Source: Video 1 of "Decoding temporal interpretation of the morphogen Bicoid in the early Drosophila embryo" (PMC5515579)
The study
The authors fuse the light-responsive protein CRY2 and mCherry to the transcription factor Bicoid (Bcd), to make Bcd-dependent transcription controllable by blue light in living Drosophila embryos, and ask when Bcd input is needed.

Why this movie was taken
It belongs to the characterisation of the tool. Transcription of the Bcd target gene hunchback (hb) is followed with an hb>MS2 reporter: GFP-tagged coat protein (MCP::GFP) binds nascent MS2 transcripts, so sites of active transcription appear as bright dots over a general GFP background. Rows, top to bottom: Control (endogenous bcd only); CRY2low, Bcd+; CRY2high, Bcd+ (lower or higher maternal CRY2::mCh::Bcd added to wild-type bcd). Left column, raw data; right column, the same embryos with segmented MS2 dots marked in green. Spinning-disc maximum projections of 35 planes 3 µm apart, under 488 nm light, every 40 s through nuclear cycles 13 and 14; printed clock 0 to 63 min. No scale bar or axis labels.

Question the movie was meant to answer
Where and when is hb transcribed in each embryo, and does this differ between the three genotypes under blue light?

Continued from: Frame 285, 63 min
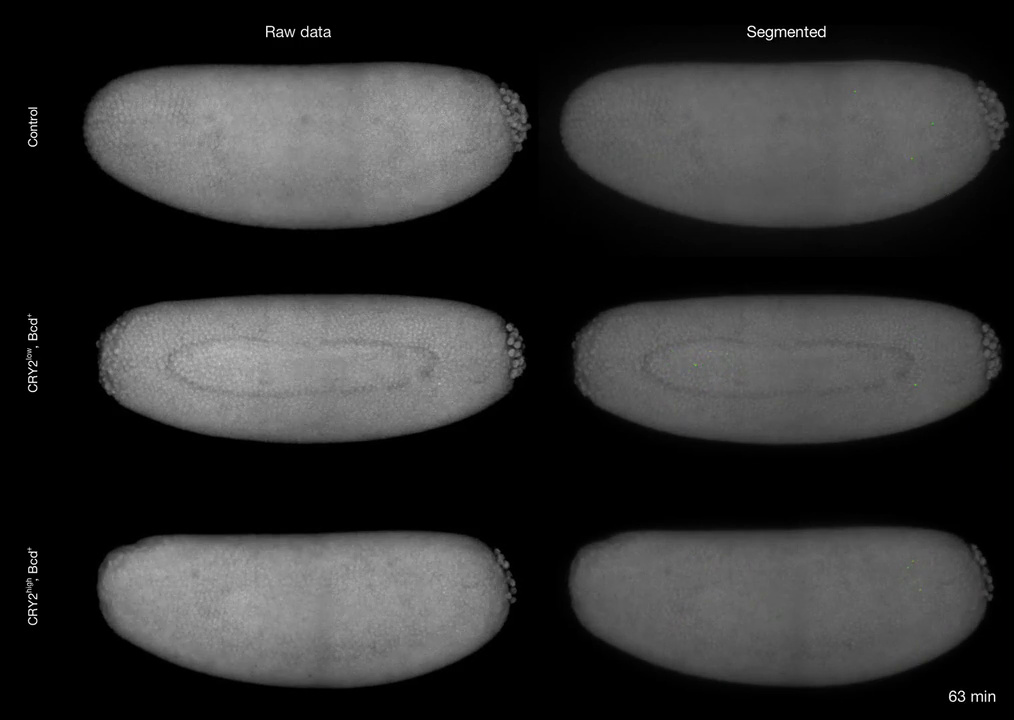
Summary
In these syncytial embryos, maternal Bcd enters anterior nuclei and activates hb in each interphase, while terminal-gap inputs, known from other work, drive a separate posterior domain. MS2 dots report nascent transcription. In cycle 13 the control fills its anterior by 3 min, back to an edge just short of mid-embryo, and adds posterior sites from about 6 min. Both CRY2 embryos start weakly and lose their sites early, CRY2high by 6 to 7 min and CRY2low by about 8. Nuclei dissolve in mitosis 13 at about 11 min in CRY2low, 13 in CRY2high and 17 in the control. In cycle 14 the control refills to about 230 anterior sites by 22 to 23 min, whereas CRY2low and CRY2high reach only about 100 and 80, with posterior domains as full as the control's. Control output thins to an anterior cluster and an edge band by 35 min, and most is gone by 40 to 43. CRY2high keeps transcribing, especially posteriorly, until about 60 min. By 63 min all are almost silent. Illuminated fusion probably interferes with endogenous Bcd, consistent with a later description of Bcd fused to CRY2 as a light-inducible dominant negative (PMC9019726).

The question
The movie answers this partly. It clearly shows where and when hb is detected: an anterior and a posterior domain, interrupted by mitosis and lost during late cycle 14. The genotypes differ: both CRY2 embryos have weaker, shorter anterior transcription in cycle 13 (3 to 7 min) and fewer anterior sites in cycle 14 (22 to 30 min). Part of the cycle 13 difference is pace: CRY2low's fade matches the stage at which the control's sites fade before mitosis, and only CRY2high's loss is clearly premature. CRY2high outlasts the control at 50 min. Dose dependence is only suggested, because CRY2high's dots are dim in both domains, which may be optical. One embryo per genotype, differences in pace and view, and no dark comparison or light-exposed untagged mCh::Bcd prevent attributing the change to light acting on CRY2.

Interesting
1. In cycle 14 CRY2high fills its posterior domain almost completely by 21 min while its anterior reaches only about a third of the control's sites; the two domains start together. This suggests interference specific to Bcd-driven transcription; moderate confidence, since segmentation may miss dim sites. Test: measure both domains in staged replicates, with a Bcd-independent MS2 reporter alongside.

2. In cycle 14 both CRY2 embryos leave the anterior-most quarter almost silent, whereas control sites reach nearer the pole (27 and 35 min). Interference may peak where the fusion is most concentrated; low to moderate confidence, since terminal signalling or undetected weak sites could contribute. Test: quantify fusion concentration against dot intensity per nucleus, with and without torso signalling.

3. CRY2high transcribes late, and its anterior surface hollows from about 40 min, while CRY2low revives a sparse band at a quarter of its length (55 to 58 min) and forms rounded anterior protrusions (63 min). Altered gap-gene feedback could delay shutdown or displace late activity, and light stress or faulty cellularisation could deform the anterior; low confidence. Test: replicate embryos under graded light, with a membrane marker and staining for gap proteins.

